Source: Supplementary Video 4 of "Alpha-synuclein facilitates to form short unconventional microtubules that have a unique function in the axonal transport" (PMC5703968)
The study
The authors ask how synucleins relate to microtubules and to axonal transport of the motor cytoplasmic dynein, using cultured dorsal root ganglion (DRG) neurons, purified proteins and rat femoral nerve.

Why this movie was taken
To view α-synuclein in living axons together with tubulin and one transport-related protein. Neurons (probably mouse; species not stated for this movie) express three tagged proteins. Four stacked strips show one axon: mNeonGreen fusion (green), mCherry-αSyn (red), mTurquoise2-βIII-tubulin (cyan) and the merge. The green protein changes between clips: DIC1 (dynein intermediate chain) in the first frame, mNudC (a kinesin adaptor) in the last; the legend also lists LIS1 (dynein regulator), presumably the middle clip. No siRNA or mutant is mentioned. The soma lies to the left (arrow). Methods give 100 ms exposures every 500 ms, 120 time points, at 37 °C; playback 5×. No clock is visible in the two frames seen. Scale bar 5 µm.

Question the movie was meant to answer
How do the signals of the three proteins behave along the axon, and how do they relate to one another over time?

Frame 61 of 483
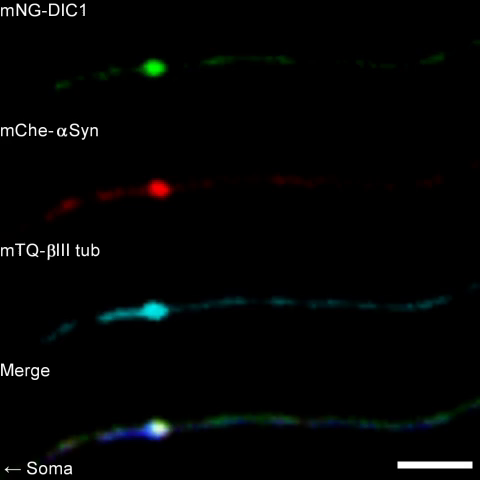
This is a stretch of living sensory axon, a thin process that depends on microtubule transport between its distant soma and tip. In axons generally, microtubules point their plus ends away from the soma; kinesins walk outward along them and cytoplasmic dynein walks back. Dynein must therefore itself be delivered outward before it can haul cargo home. DIC1 reports the dynein complex, through the subunit that helps link it to cargo and regulators, and βIII-tubulin reports microtubules plus unpolymerised tubulin. α-Synuclein, a small presynaptic protein, is known to travel largely in slow axonal transport. The experiment asks whether these proteins share a moving carrier, perhaps a short microtubule fragment bearing dynein.

At this moment the axon holds one concentrated accumulation, just under 2 µm across, where DIC1, α-synuclein and tubulin all peak together. Tubulin also extends about 3 µm from it toward the soma, with weaker α-synuclein and little DIC1, so the three do not match everywhere. Elsewhere all three are faint and patchy. The accumulation could be a transported complex, or a varicosity holding more of every protein simply because the axon is wider there. One frame cannot separate these; sustained movement along the axon would favour a carrier, though co-movement alone would not prove direct binding.

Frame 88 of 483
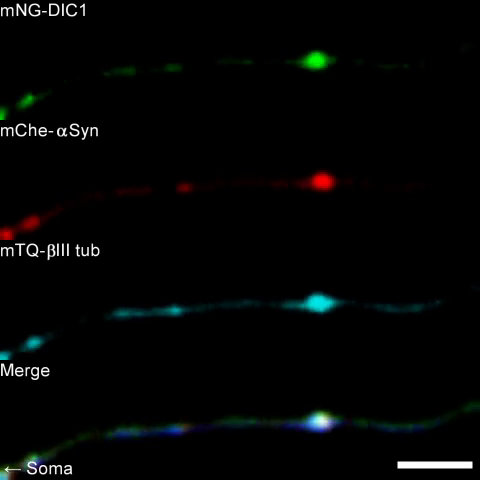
The axon is carrying the accumulation outward, away from the soma, with DIC1, α-synuclein and tubulin staying together for about 11 µm. This rules out a fixed varicosity. The movement starts at about 0.7 µm/s and then holds roughly 1.2–1.6 µm/s, within the range known for kinesin transport. This assumes one new picture per 0.5 s, or three movie frames per second, because every third frame is a repeat. Diffusion would spread the proteins out, so a motor is probably pulling a compact carrier while its dynein rides as inactive cargo. Fast runs can still fit slow transport overall, because in other axons long pauses separate them.

Most of the tubulin-rich tail does not travel with it: it is left behind, and a weaker focus containing all three proteins later moves outward from there. Two more triple-labelled foci have entered from the soma side. α-Synuclein's small, changing offset may reflect sequential exposures. A large organelle locally widening the axon could also concentrate all three proteins, so binding remains unproven.

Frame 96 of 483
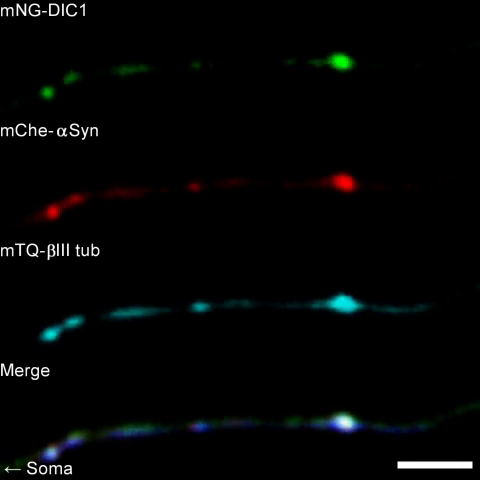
The carriers have switched into different phases of transport. The large accumulation continues outward, covering about 1.6 µm, but most of that comes early and it then creeps. The middle focus jumps about 1.5 µm outward and then stalls, while the incoming pair keeps advancing, slowing modestly and staying roughly 2 µm apart. The tubulin-rich stretch just behind the middle focus hardly shifts. Such differences argue against drift of the whole axon, and suggest motors on each carrier engage and pause separately, as is typical of slow axonal transport. A kinesin may be detaching, or an obstacle or opposing dynein may be resisting it; the frames cannot say which.

α-Synuclein led by about 0.6 µm while the middle focus was moving, but overlaps tubulin once it stalls, strengthening the sequential-exposure explanation. DIC1 is faint there, so dynein content appears to differ between carriers. In the large accumulation, all three proteins stay concentrated together even as it slows.

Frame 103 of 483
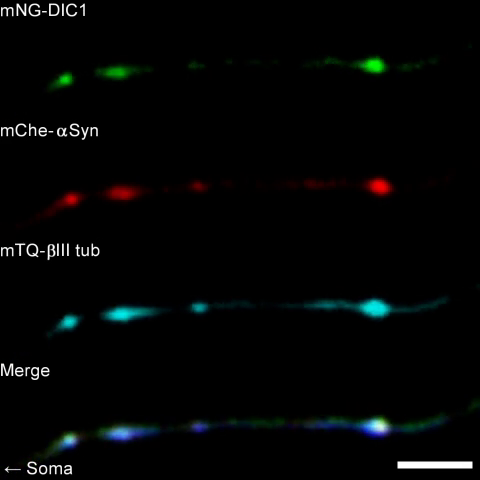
The large carrier has resumed its outward run: it picks up from a creep to a fairly steady 1 µm/s, counting one new picture per 0.5 s, and covers about 2.3 µm. Creep followed by acceleration suggests that kinesin re-engaged, or that resistance from an obstacle or opposing dynein eased. DIC1, α-synuclein and tubulin remain concentrated together through this cycle, although tubulin also stretches a few micrometres behind with much weaker DIC1 and α-synuclein. The middle focus stays stalled, so the restart is local.

Nearer the soma, the leading member of the incoming pair advances about 3 µm and runs into the tubulin-rich stretch. Its DIC1 and α-synuclein can be followed into the stretch without a stop, and tubulin there brightens into a more compact accumulation, so the carrier is probably overlapping material already in the axon rather than fusing with it. The rear member advances only a little over 1 µm, falling to roughly 3.5 µm behind, so the pair were not rigidly linked.

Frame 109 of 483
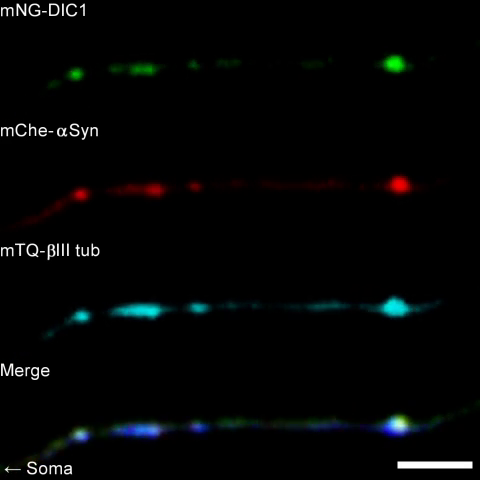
The carrier that ran into the tubulin-rich stretch nearer the soma is moving on along it. Its leading side advances about 2 µm, roughly 1 µm/s at one new picture per 0.5 s, strongest in α-synuclein and accompanied by DIC1 and tubulin. Weaker signal, mostly tubulin, remains behind, so the tubulin-rich body lengthens from roughly 2 to over 3 µm. This argues against lasting fusion: the carrier was probably passing over tubulin already there, though some of its own material may be lagging. α-Synuclein again leads on the moving part, as sequential exposures would predict.

The large carrier continues outward about 1.3 µm with all three proteins together, averaging near 0.65 µm/s, so its faster run has eased. The faint tubulin stretch behind it stays in place as the carrier pulls away, suggesting it is resident axonal tubulin rather than attached cargo.

The rear focus advances about 0.7 µm, then nearly stops, and the middle focus remains stalled, so movement is still controlled carrier by carrier.

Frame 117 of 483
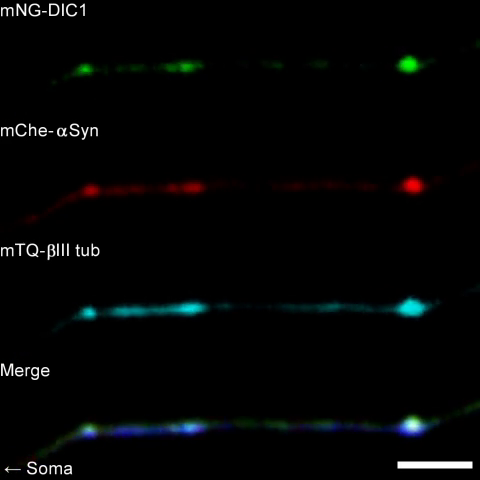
The carrier drawn out of the nearer-soma accumulation has run forward and stopped at the same site as the stalled middle focus. Its DIC1 and α-synuclein peaks advance nearly 3 µm, mostly early, then the front scarcely passes the place where the middle focus sat. The two foci can no longer be told apart. A local obstacle or microtubule ending may halt carriers here, or the middle focus itself may block the path.

Tubulin now fills a continuous stretch of roughly 6 µm, whose soma-side end has not moved, while DIC1 and α-synuclein concentrate toward its leading end. Two carriers separating cleanly would probably leave a gap, so stretching of flexible material, or resident microtubules between the foci, remains possible.

The large carrier advances about 1 µm, mostly early, then creeps with all three proteins together. α-Synuclein still leads DIC1 there by about 0.3 µm, so sequential exposure alone cannot explain the offset; fixed channel misalignment probably contributes.

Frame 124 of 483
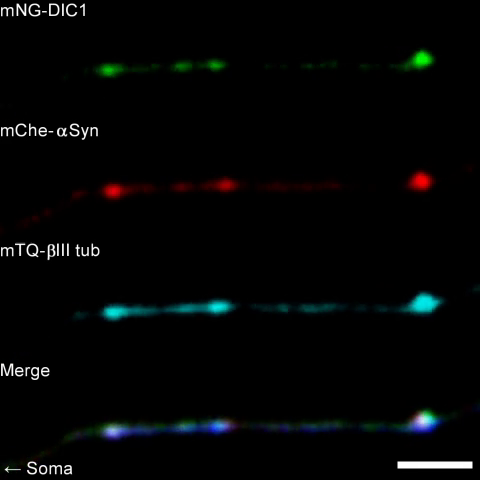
The middle carrier has escaped the site where it stalled. It stays nearly in place at first, then its leading part runs about 2 µm outward late in the interval, at roughly 1.7–1.8 µm/s if each new picture is 0.5 s. A weaker focus, clearest in DIC1, stays at the stall site, so the carriers that had overlapped there are resolved again, or one has split. Whatever held them was temporary, which argues against a permanent microtubule ending; kinesin probably re-engaged on just one.

The rear carrier advances about 1.6 µm, fastest in mid-interval, and joins the soma-side end of the tubulin stretch, where all three proteins now concentrate. That stretch has thinned midway, suggesting its material is redistributing between the two ends.

The large carrier creeps on by less than 1 µm. α-Synuclein leads DIC1 by about 0.7 µm on the fast runner but by only 0.2–0.3 µm on average on slow carriers, as expected if sequential exposures add to a small fixed misalignment.

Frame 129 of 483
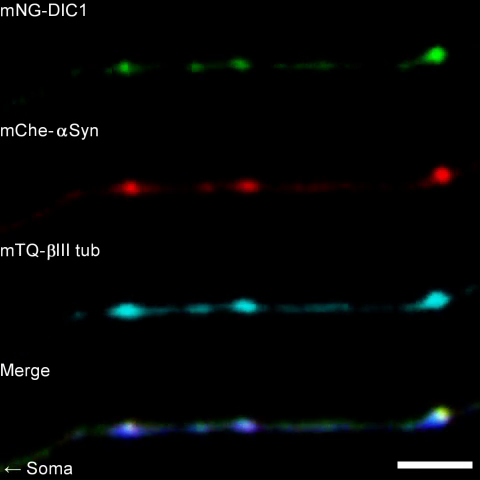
All the carriers on this stretch now move outward, each at its own pace. The fast runner covers about 1.6 µm, mostly early, then slows. The weaker focus left at the stall site has now gone too, advancing nearly 1 µm, so that hold was temporary for both. The rear carrier advances about 1 µm, and the large carrier barely moves at first, then covers about 0.7 µm late, probably as kinesin pulling resumes.

The tubulin stretch has resolved into three advancing foci, each with DIC1 and α-synuclein, joined by fainter tubulin. The tubulin between them dims but does not disappear as they move on, so the stretch probably combined cargo on overlapping carriers with resident axonal tubulin. The same foci moving in all three channels supports shared carriers, but not direct binding.

α-Synuclein's lead over DIC1 returns, about 0.35 µm, as the large carrier accelerates, again as sequential exposures predict. DIC1 and tubulin trail behind it, so some material may lag or be resident.

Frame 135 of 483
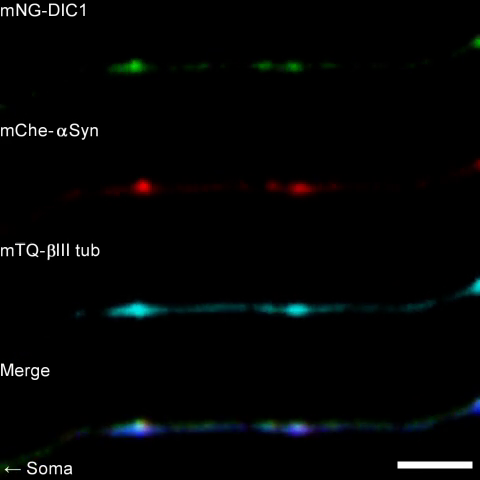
The two carriers that escaped the stall site are now on fast outward runs, and the trailing one is gaining. The leading one covers about 3.5 µm and slows at the end, while the weaker follower covers about 4.5 µm, roughly 2.3 µm/s at one new picture per 0.5 s. Their gap shrinks from almost 3 µm to about 2 µm, so separate kinesin teams probably pull them. The large carrier runs nearly 3 µm, fairly steadily, and is leaving the imaged stretch. The rear carrier mostly pauses, then creeps 0.6–0.8 µm late.

DIC1, α-synuclein and tubulin move together on the runners, extending the evidence for shared carriers. Faint tubulin, with traces of DIC1 and α-synuclein, remains behind and between them. The part ahead of the leading runner hardly moves as carriers pass, so it is probably resident axonal material.

α-Synuclein still leads by a few tenths of a micrometre on the rear carrier while it is nearly still, so sequential exposures may not explain all of the offset.

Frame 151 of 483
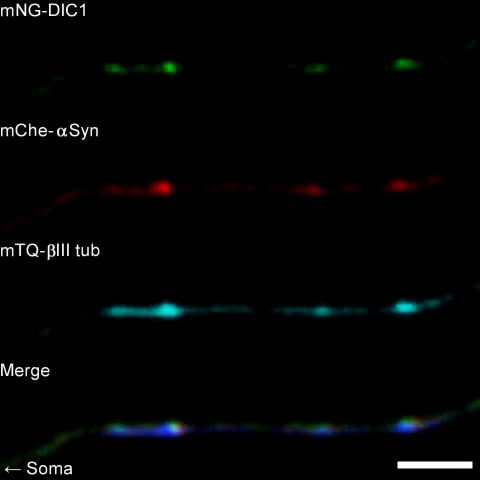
The leading runner has pulled away from its follower, reversing the earlier catch-up. It covers about 7 µm, with its fastest burst late and a slowdown at the end, averaging about 1.3 µm/s at one new picture per 0.5 s. The follower slows mid-interval, then recovers, gaining about 3.5 µm, so their gap opens to nearly 6 µm. Each carrier evidently changes pace on its own. The large carrier has left the stretch.

The rear carrier creeps out about 2 µm, leaving a tubulin-rich stretch that stays anchored on its soma side, where weaker DIC1 appears. This looks mostly like resident tubulin being left behind, although stretched or lagging cargo could contribute.

Faint tubulin ahead of the leader holds still, then its front advances over 1 µm as the leader nears, weakening my view that it is resident.

While all three signals are renewed together, they keep travelling together on both runners. Late in the sequence the DIC1 and α-synuclein views are not always renewed with tubulin, so offsets above 1 µm and an apparent late lag of α-synuclein do not show the proteins separating.

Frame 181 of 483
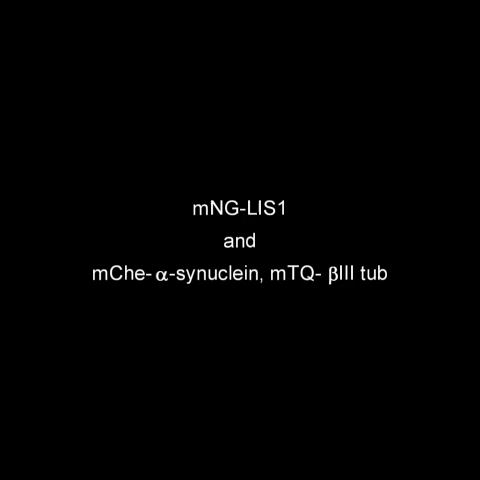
No axon is visible now: the DIC1 sequence has ended, so the fate of its last runners and stretched rear carrier is unknown. The title confirms that the next clip pairs LIS1 with α-synuclein and βIII-tubulin.

LIS1 binds dynein's motor domain. In earlier biochemical work it held dynein on microtubules in an idle state, which was proposed to let kinesin carry the complex outward; later studies show that LIS1 also helps assemble active dynein. If the DIC1-bearing carriers hold dynein with this regulator, LIS1 should form foci that run and pause outward with α-synuclein and tubulin. Diffuse LIS1, or LIS1 foci moving independently, would argue against a stable shared cargo.

With DIC1 not tagged, dynein's presence on any LIS1 carrier would have to be inferred. Shared movement still would not prove direct binding, since all three could ride on, or be concentrated around, one larger structure.

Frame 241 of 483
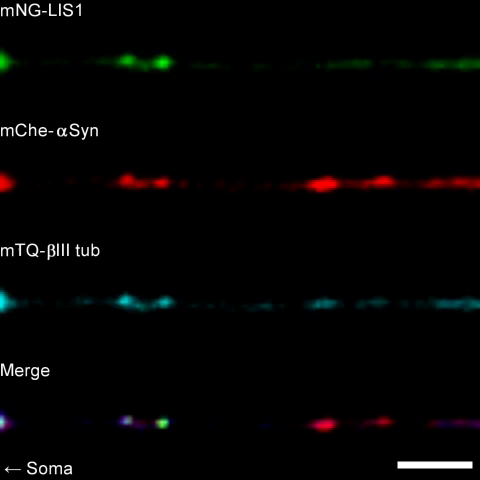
In this second axon, LIS1 is not spread evenly: it gathers with α-synuclein and tubulin at some sites but not others. All three proteins share an accumulation at the soma-side edge and a pair of foci about 2.3 µm apart, joined by weaker signal, which could be two neighbouring carriers or one flexible one. Farther out, the strongest α-synuclein focus contains tubulin but very little LIS1. Weak LIS1 instead lies mostly between it and the next α-synuclein focus, about 4 µm on, and all three proteins form a more continuous stretch beyond.

A wider axon would be expected to concentrate all three proteins together, so local width alone poorly explains these differing proportions. LIS1 probably occupies only some α-synuclein- and tubulin-rich structures, or exchanges on and off them. Movement between exposures would have to be unusually fast to cause so large a mismatch. This first view cannot show which foci are moving, so shared transport remains untested for LIS1.

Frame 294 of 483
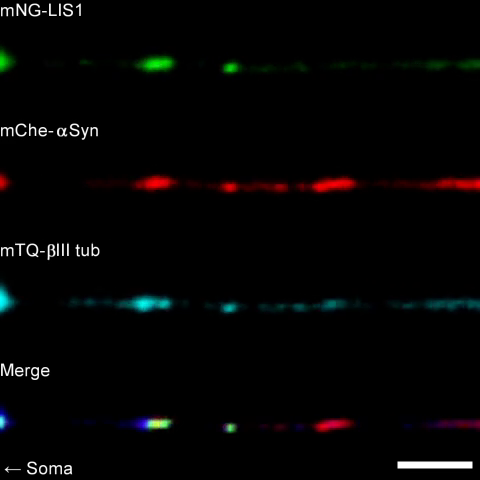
LIS1 is now seen travelling outward with α-synuclein and tubulin, as expected if kinesin carries idle dynein machinery on a shared carrier. The front focus of the pair slips nearly 1 µm toward the soma and returns, then the rear one jumps onto it. A triple-labelled carrier splits from that site and gains about 4 µm, pausing midway, while dimmer material stays put. Another leaves the soma-side accumulation and runs nearly 9 µm, mostly at 0.9–1 µm/s if each new picture is 0.5 s, until it overlaps the focus still paused there. This resembles the earlier DIC1-labelled overlaps and suggests a temporary local obstacle.

The strong α-synuclein focus farther out, still poor in LIS1, stays put, but α-synuclein around it moves toward the soma. Its outer neighbour moves in about 2 µm and joins it; later another focus runs over 4 µm soma-ward at roughly 2 µm/s and merges, and a third leaves its soma side. The later two carry no clear LIS1 or tubulin, so they are probably a different cargo, perhaps drawn by active dynein. The paused LIS1-rich focus shows that LIS1 alone does not ensure movement.

Tubulin peaks almost 1 µm behind LIS1 in the final overlap. Sequential exposures, or unequal contents of the overlapping carriers, could explain this.

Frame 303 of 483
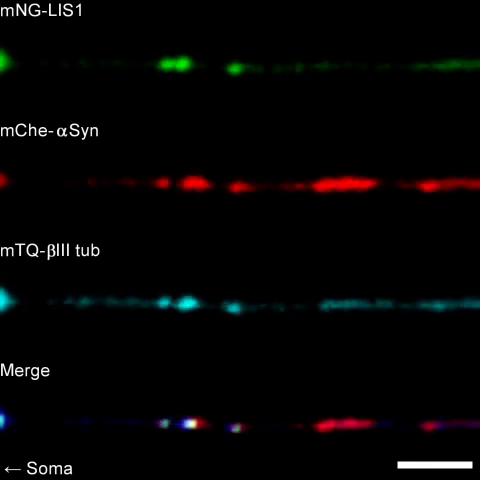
The overlap between carriers was temporary: after the material rich in LIS1, α-synuclein and tubulin draws together, it separates into two foci. Tubulin's earlier lag disappears during the compaction, as expected if the incoming carrier was still catching up. The leading part then runs out about 1.5 µm in α-synuclein and tubulin while the rear hardly moves, suggesting kinesin pulls mainly on one. The small triple-labelled focus ahead barely advances.

α-Synuclein also travels toward the soma, probably drawn by active dynein. A weak focus just beyond the small carrier pauses, then moves back about 3 µm within roughly a second and merges with it. Farther out, separate α-synuclein patches move soma-ward and join the strong focus, lengthening it, with only faint tubulin alongside. LIS1 stays near background in both, so this traffic may need little stably bound LIS1.

In the last picture where all three views are renewed, α-synuclein leads LIS1 by about 0.3 µm on the front carrier and trails by about 0.3 µm on the rear, so uniform misalignment cannot explain both; sequential exposures or unequal contents could.

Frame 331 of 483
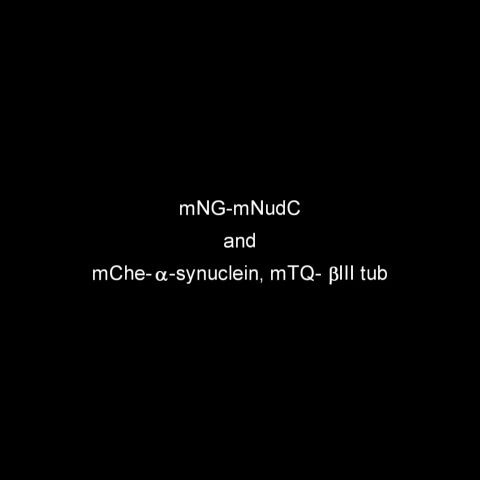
No axon is visible now: the LIS1 sequence has ended, so whether the two separated carriers kept going, and whether the α-synuclein moving toward the soma continued, is unknown. The title confirms that the last clip pairs mNudC with α-synuclein and βIII-tubulin.

mNudC moves the question from the cargo to the motor. In earlier work it bound kinesin-1 and dynein-associated proteins and was needed for dynein's outward transport, so it was proposed to connect the two. It also acts as a chaperone partner that stabilises proteins such as LIS1, so its presence alone does not prove a linking role.

If mNudC couples kinesin to these carriers, it should run outward and pause with α-synuclein and tubulin, and be weak on material moving toward the soma. An mNudC signal spread along the axon would suggest brief or weak attachment. Kinesin, dynein and LIS1 are not tagged here, so their presence would be inferred.

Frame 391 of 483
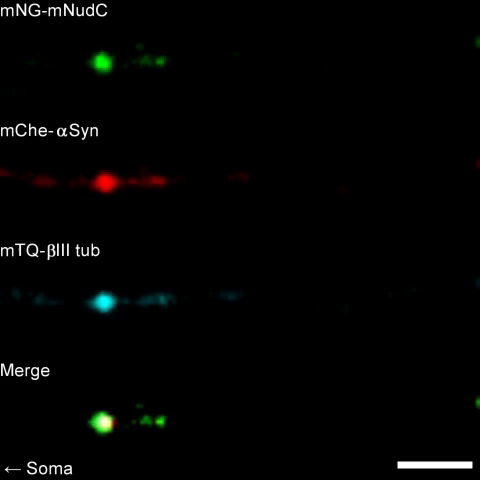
In this third axon, mNudC is strongly concentrated with α-synuclein and tubulin in one compact accumulation, about 1.5 µm across, as expected if a kinesin adaptor sits on the same kind of carrier. Their peaks agree within about 0.2 µm. A patchy stretch roughly 2–4 µm farther out also holds all three, and a weak triple signal, clearest in mNudC, lies at the far outer edge.

The proteins do not match everywhere: α-synuclein and tubulin extend toward the soma with almost no mNudC, and form a faint patch about 8–9 µm beyond the accumulation with only a trace of it. mNudC therefore probably occupies only some of these structures, much as LIS1 did, though weak mNudC may fall below the display range, which could also hide a diffuse soluble pool.

The accumulation could still be a varicosity or large organelle concentrating all three. Outward movement would exclude a fixed swelling; this first view shows none yet.

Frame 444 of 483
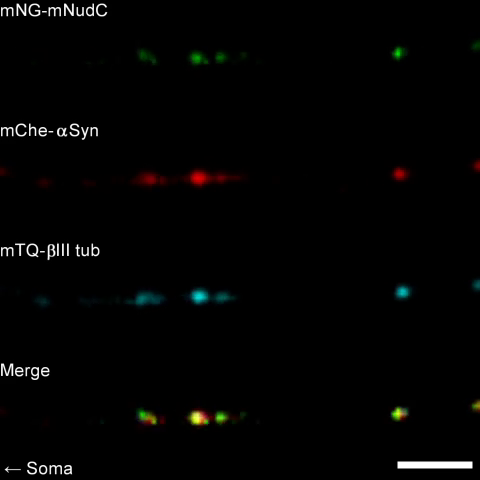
MNudC now runs outward with α-synuclein and tubulin, as expected if a kinesin adaptor rides the shared carrier, so the accumulation was not a fixed varicosity. It first covers about 3 µm at 0.75 µm/s, if each new picture is 0.5 s, overlaps the patchy stretch ahead, then slows and lengthens. A triple-labelled runner then pulls out of its leading edge and covers about 15 µm in 8 s. It averages nearly 2 µm/s with one brief slowdown midway, before stopping and starting to slip back toward the soma. The brightest material left behind creeps about 1.6 µm while its rear neighbour, where the patch had been, hardly moves. Kinesin probably engages on these carriers separately.

During the fast run α-synuclein leads tubulin by about 0.7–1 µm, with mNudC between; the lead vanishes as the runner stops, favouring sequential exposures. The α-synuclein–tubulin patch nearest the soma, poor in mNudC, stays put, but mNudC-bearing foci pause too, so mNudC does not by itself ensure movement. Its dimming could reflect bleaching or dispersal.

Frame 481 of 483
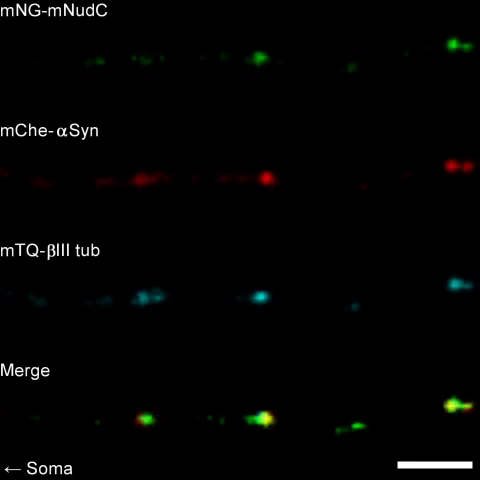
The leading runner moves toward the soma, then outward again, which suggests that outward- and soma-directed motors share one carrier. It drifts back about 1.8 µm over roughly 5 s, at one new picture per 0.5 s, with a short faster step. It then pauses and runs outward about 5 µm, peaking near 1.8 µm/s, and stops close behind a focus near the outer edge. Dynein may briefly win over kinesin here, although neither is tagged and elastic recoil could look similar. mNudC stays with α-synuclein and tubulin through both directions, contradicting my expectation that it would be weak on soma-ward material.

The brightest focus advances about 4 µm, then nearly stalls. Its weaker neighbour pulls ahead and can be followed for over 8 µm before it slows, where faint tubulin had already been. The rear material stays put.

On the runner, α-synuclein leads tubulin by about 0.7 µm on average during fast outward movement and trails slightly during the soma-ward drift, supporting sequential exposures. As this last sequence closes, all three clips show shared moving carriers, with direct binding still unproven.

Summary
Sensory axons depend on outward transport from the soma, including delivery of the dynein that later hauls cargo home. Here DIC1, LIS1 and mNudC, each in a separate axon, often travelled outward with α-synuclein and βIII-tubulin on discrete carriers, probably pulled by kinesin. Times assume one new picture per 0.5 s, which makes three movie frames one second because every third frame is a repeat.

In the DIC1 axon, the large carrier moved about 16 µm in 16 s (frames 61–109), averaging 1 µm/s despite creeping at times. Smaller carriers overlapped, stalled, separated and resumed independently (frames 96–151, about 12–30 s). In the LIS1 axon, a carrier ran nearly 9 µm into a paused focus by about 18 s, and the material then separated (frames 241–303). In the mNudC axon, one accumulation advanced and divided, sending out a runner that covered 15 µm in 8 s; it then reversed briefly and resumed outward (frames 391–481, to 30 s). Fast runs separated by pauses fit slow axonal transport. In hippocampal axons most net outward shifts of dynein are only 0.01–0.05 µm/s [PMC4893161], far below these runs, and half a minute here cannot measure an overall rate.

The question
Largely yes for behaviour, not for mechanism. The three signals in each clip frequently concentrate and travel together: DIC1 in frames 61–151, LIS1 in 241–303 and mNudC in 391–481. Co-movement through runs, pauses and, for mNudC, a reversal argues against fixed axonal swellings and supports shared carriers. α-Synuclein's lead over the other two grows with speed, by about 0.2 µm per µm/s over DIC1, LIS1 or mNudC and about 0.4 over tubulin. On the mNudC runner its lead over tubulin turns slightly negative when the carrier reverses. Sequential exposure of one moving carrier explains this, with a small fixed offset in the DIC1 clip.

The match is incomplete: α-synuclein- and tubulin-rich structures carry little LIS1 (241, 303) or mNudC (391, 444), some α-synuclein moves soma-ward without clear LIS1 or tubulin (279–300), and some tubulin remains behind. The movie cannot show direct binding, short microtubule fragments, or whether α-synuclein is required. Dynein, LIS1 and mNudC were never imaged together, and one axon each gives no frequency.

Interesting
1. Carriers overlap at temporary stopping places, then leave separately (frames 109–135, 294–303, 403–421). An obstacle, a microtubule end or the paused carrier itself could cause this. I am fairly sure of the stalls but not their cause. Kymographs with simultaneous organelle and microtubule-end markers would test whether sites recur.

2. In the LIS1 axon, α-synuclein foci poor in LIS1 and tubulin run toward the soma at roughly 2 µm/s or faster (279–285, 297–300), joining or leaving a bright α-synuclein focus that stays put. They may be vesicles drawn by dynein, separate from the outward carriers. I am fairly sure of the movement, less sure of the composition because weak signals may be missed. Imaging with vesicle and endosome markers plus acute dynein inhibition could test this.

3. The leading mNudC carrier moves about 2 µm toward the soma, then outward again (442–481), retaining all three proteins; a LIS1 carrier makes a similar excursion of nearly 1 µm (241–253). Opposing motors may share these carriers, or they may recoil elastically. I am fairly sure of the reversals but unsure of their mechanism. Acute dynein inhibition should reduce dynein-driven reversals, while recoil should persist.

